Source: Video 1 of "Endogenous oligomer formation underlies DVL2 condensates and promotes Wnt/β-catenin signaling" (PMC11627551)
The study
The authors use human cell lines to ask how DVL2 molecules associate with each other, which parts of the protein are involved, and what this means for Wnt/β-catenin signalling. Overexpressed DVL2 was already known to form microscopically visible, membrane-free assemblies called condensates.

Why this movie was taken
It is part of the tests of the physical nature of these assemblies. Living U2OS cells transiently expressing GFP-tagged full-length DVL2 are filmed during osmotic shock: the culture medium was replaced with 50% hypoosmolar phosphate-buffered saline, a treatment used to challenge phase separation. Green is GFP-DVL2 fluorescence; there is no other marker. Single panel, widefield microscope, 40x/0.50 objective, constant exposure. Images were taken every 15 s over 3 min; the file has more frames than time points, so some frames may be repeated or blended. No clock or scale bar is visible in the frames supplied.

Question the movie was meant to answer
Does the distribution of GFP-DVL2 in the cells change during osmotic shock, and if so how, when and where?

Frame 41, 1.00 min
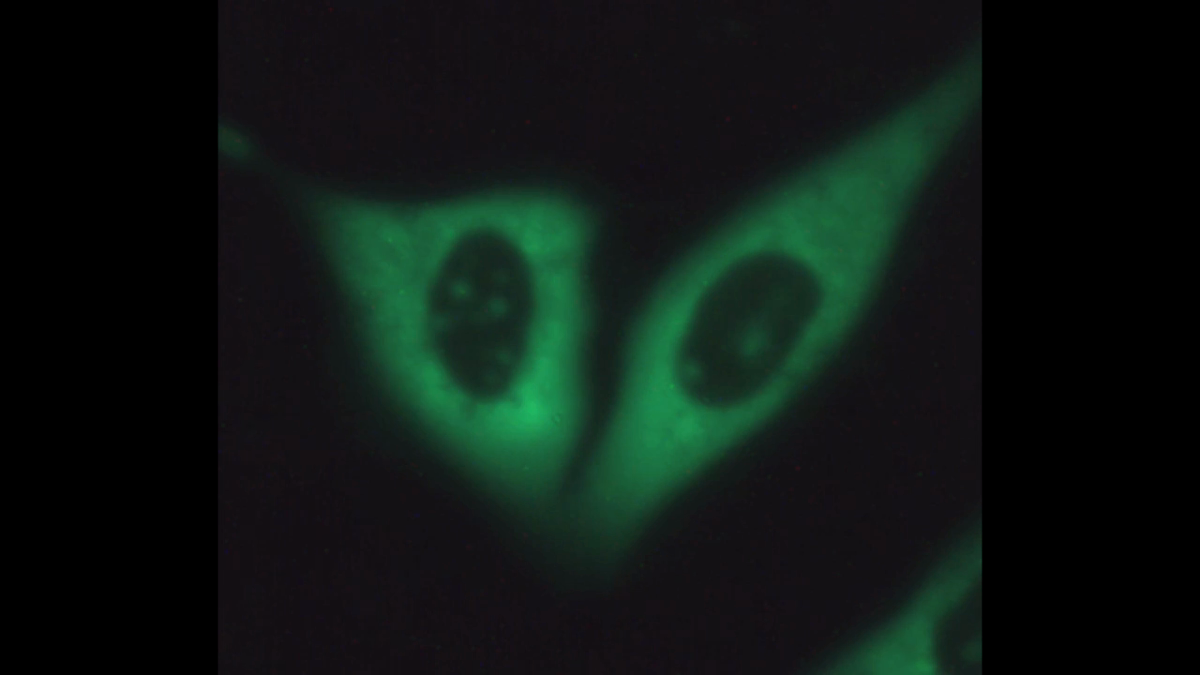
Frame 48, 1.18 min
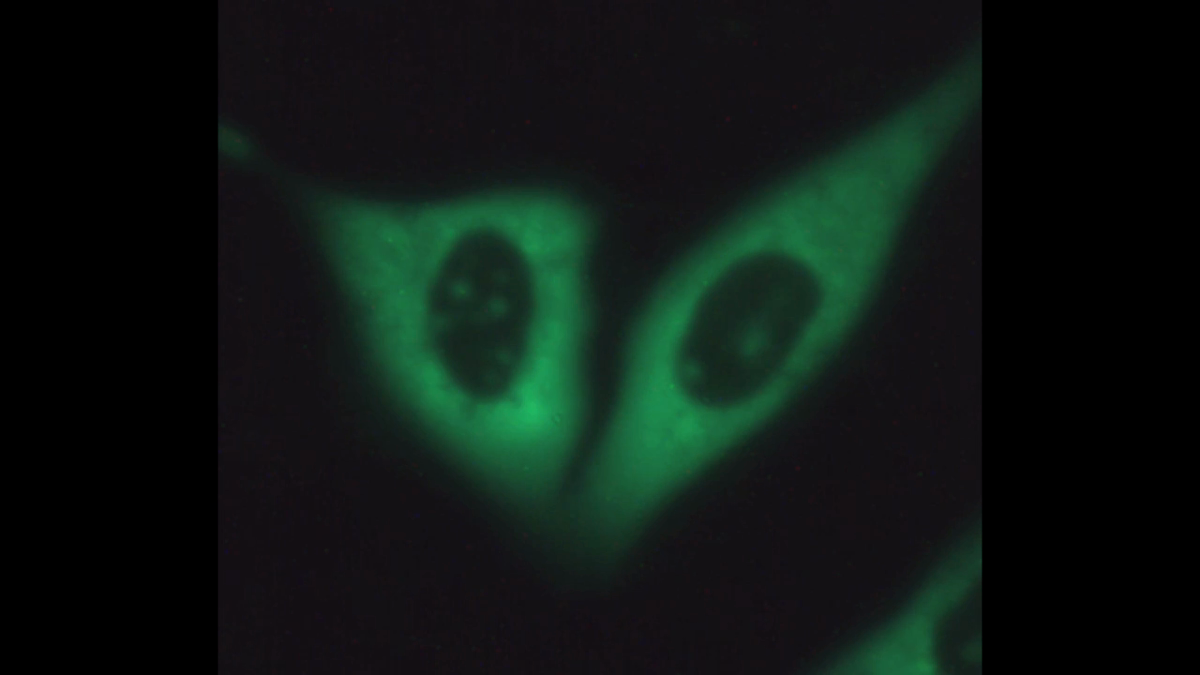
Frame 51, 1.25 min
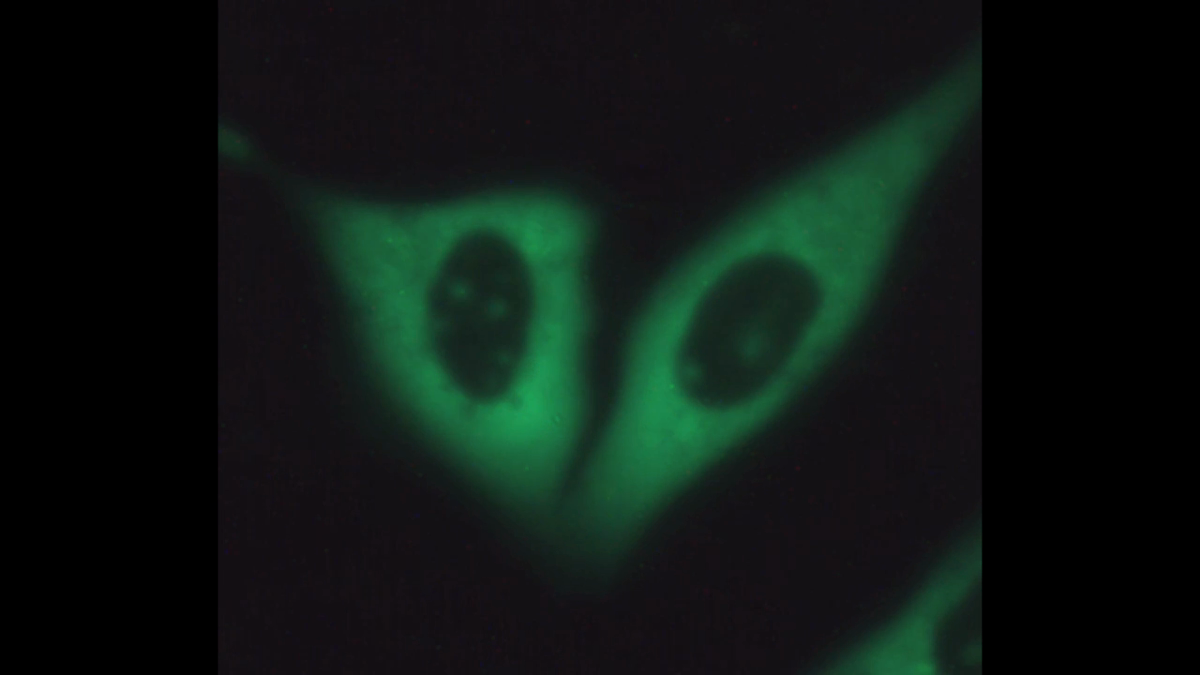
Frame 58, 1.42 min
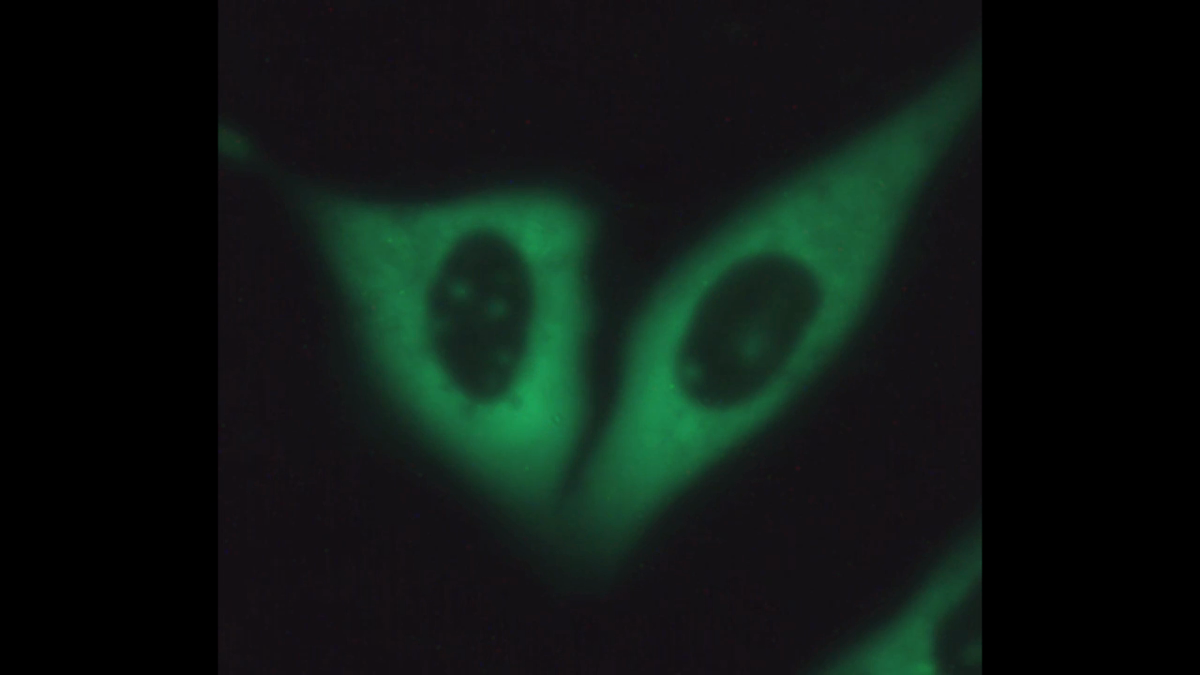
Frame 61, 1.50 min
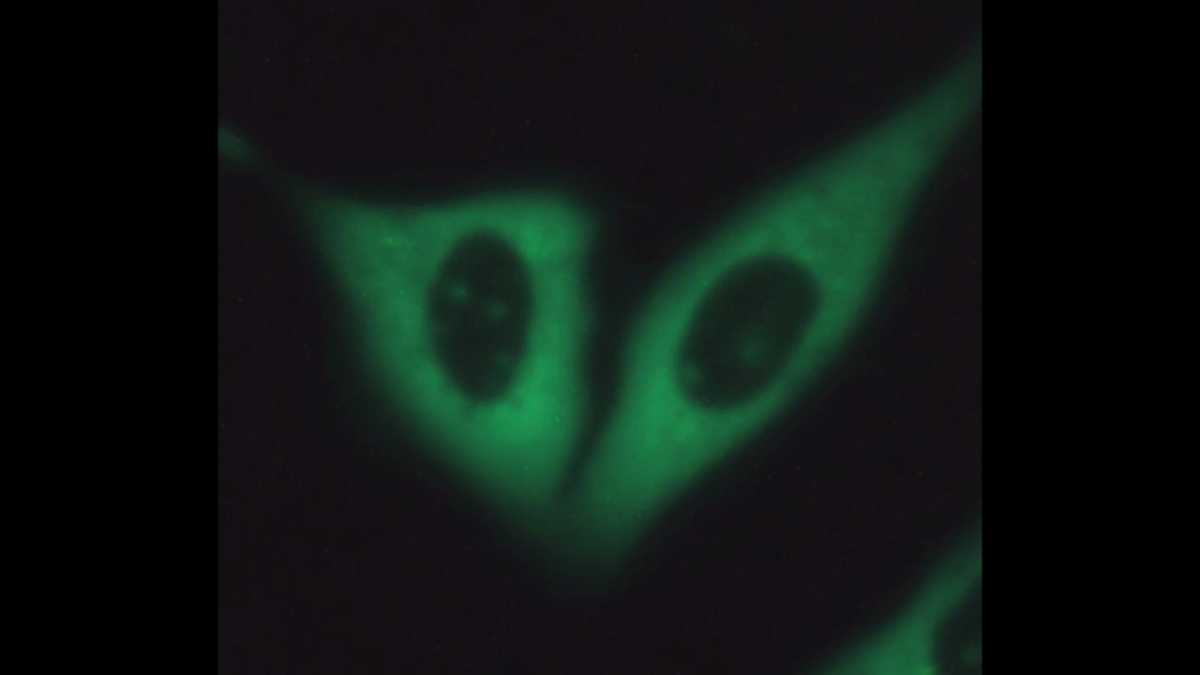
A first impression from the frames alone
A small set of nuclear-area specks disperses on a much slower clock than cytoplasmic puncta of greater brightness. Seen: weak specks remain after far brighter cytoplasmic puncta have vanished, then fade over the next two minutes; at least one in the triangular cell is still visible at the end. Size alone would predict early loss. Inference: they may lie in a compartment diluted more slowly, such as the nucleus or an envelope fold, or be held by tighter contacts or a partner. Overexpressed DVL2 is mainly cytoplasmic, so a distinct nuclear-associated pool would be notable. Cytoplasm-filled folds or focus drift are not excluded.

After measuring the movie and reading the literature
Five spots over two nuclei outlast the rest
When two cells were put into dilute medium, their bright DVL2 droplets dissolved within about a minute, but five spots seen over the two nuclei faded more slowly; whether these are droplets inside the nucleus or cytoplasm caught in folds of its surface cannot be told from this movie.

Hypotonic shock melts DVL2 droplets fast. The file contains 13 real images, 15 s apart. Of 141 followed cytoplasmic puncta, none keeps a contrast above 18 at one minute.

Five specks over two nuclei do better. All five hold a contrast of about 16 or more at one minute and three reach 23.8, against 1 and 0 of 48 cytoplasmic puncta of matched starting brightness. The best, A, keeps about half of its one-minute contrast at three minutes. So the reader's observation holds, for five specks in one movie. Two corrections apply. Persistence is not general to the nuclear area: seven of seven other specks I measured there fade to background between about 45 and 105 s. And the survivors were the brightest of the inner-nuclear candidates at the start, so size order was not reversed there. By three minutes, an equally weak spot in bright cytoplasm could not have been recognised.

What they are is untested: there is no envelope, DNA or inert cytosolic marker and no depth. My leading reading, at 40%, is cytoplasm caught in folds of the nuclear surface. In three of four fitted survivors the spot widens and loses height while its fitted light is kept to one minute, which none of seven losers does. D even gains light as neighbours melt, though it is one ill-defined spot. The triangular nucleus grows about 10% in projection. Pockets with a cytoplasmic core are established structures.

Several measurements went against this. Apertures on A and B lose 21-29% over the interval in which fits keep most light. The fade follows haze over the nucleus, but it follows cytoplasm and time nearly as well, and late on only A stays with the haze. A swelling condensate would also widen at constant light. I first took movement with the nucleus as support; cytoplasmic patches move equally, so I withdraw it.

The main rival, at 25%, is a nuclear pool that dissolves slowly. Video 2, a different nuclear protein, has a longer tail but a faster first step. The nearest opened paper reports nuclear Mx1 bodies disassembling somewhat more slowly than cytoplasmic MxA ones, again different proteins. What is left as new is two clocks for one protein within the same cells.

The source text and figures checked neither mention nor plot this. The finding is real and modest, and its cause is open. Confocal imaging with a lamin marker and a soluble cytosolic protein would decide.

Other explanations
(1) Condensates truly inside the nucleus dissolving more slowly, about 25%. For: longer tail in Video 2; nuclear Mx1 bodies disassemble somewhat more slowly than cytoplasmic MxA (PMC7939456); survivors were the brightest. Against: 7 of 7 other measured specks over the same nuclei vanish, all of them dimmer at the start; Video 2's first step is faster; different proteins; full-length DVL2 has an export signal.
(2) Size order: the largest specks over or under the nucleus simply last longest, in whatever compartment, about 15%. For: the top four of the ellipse candidates survive. Against: 0 of 48 matched cytoplasmic puncta reach 23.8 at t4, so size cannot be the whole answer unless cytoplasm near the nucleus differs.
(3) A partner or tighter contacts holding a few specks, about 10%. For: few, fixed sites. Against: they widen; no marker tests it.
(4) Visibility: weak remnants show on dark nucleus and hide in bright cytoplasm, about 7%. Injection argues against this for A at one minute, not late.
(5) Focus, bleaching or repeated frames, about 3% for the late phase.

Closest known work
PMC7939456 (opened) is nearest: nuclear GFP-Mx1 bodies disassemble in hypotonic buffer somewhat more slowly than cytoplasmic GFP-MxA. Same: slower loss over the nucleus than in cytoplasm. Differs: two proteins in separate cells and a stronger shock. Left as new: two clocks for ONE protein in the same two cells, for five specks whose compartment is unknown.
PMC9243388 (opened): review; type II invaginations and nuclear pockets have a diffusion-accessible cytoplasmic core. Differs: no DVL2 or condensates in the passages read.
PMC551520 (opened): Dishevelled enters the nucleus and is exported. Differs: no osmotic shock.
PMC3849021 (not opened; abstract): apparently nuclear lipid droplets may be cytoplasmic droplets in invaginations.
PMC9655878 (not opened; abstract): hypotonic disassembly of cytoplasmic MxA condensates.

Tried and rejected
Withdrawn after checking: 'specks ride with the nucleus, so they belong to it' - cytoplasmic patches move as far. Weakened: the haze correlation (step-by-step and late-phase tests) and light kept in place (apertures disagree in part). Plain DoG peak counts in cytoplasm were unusable because native texture gives many late peaks; replaced by ridge-controlled contrast with a random-site null after a script failure at the border. Free-width fits of C, D and E were unstable. Fixed-threshold segmentation leaked for the elongated nucleus; variable thresholds reached t11 only, so its area trend is not used. Late defocus and bleaching were rejected as the main cause.

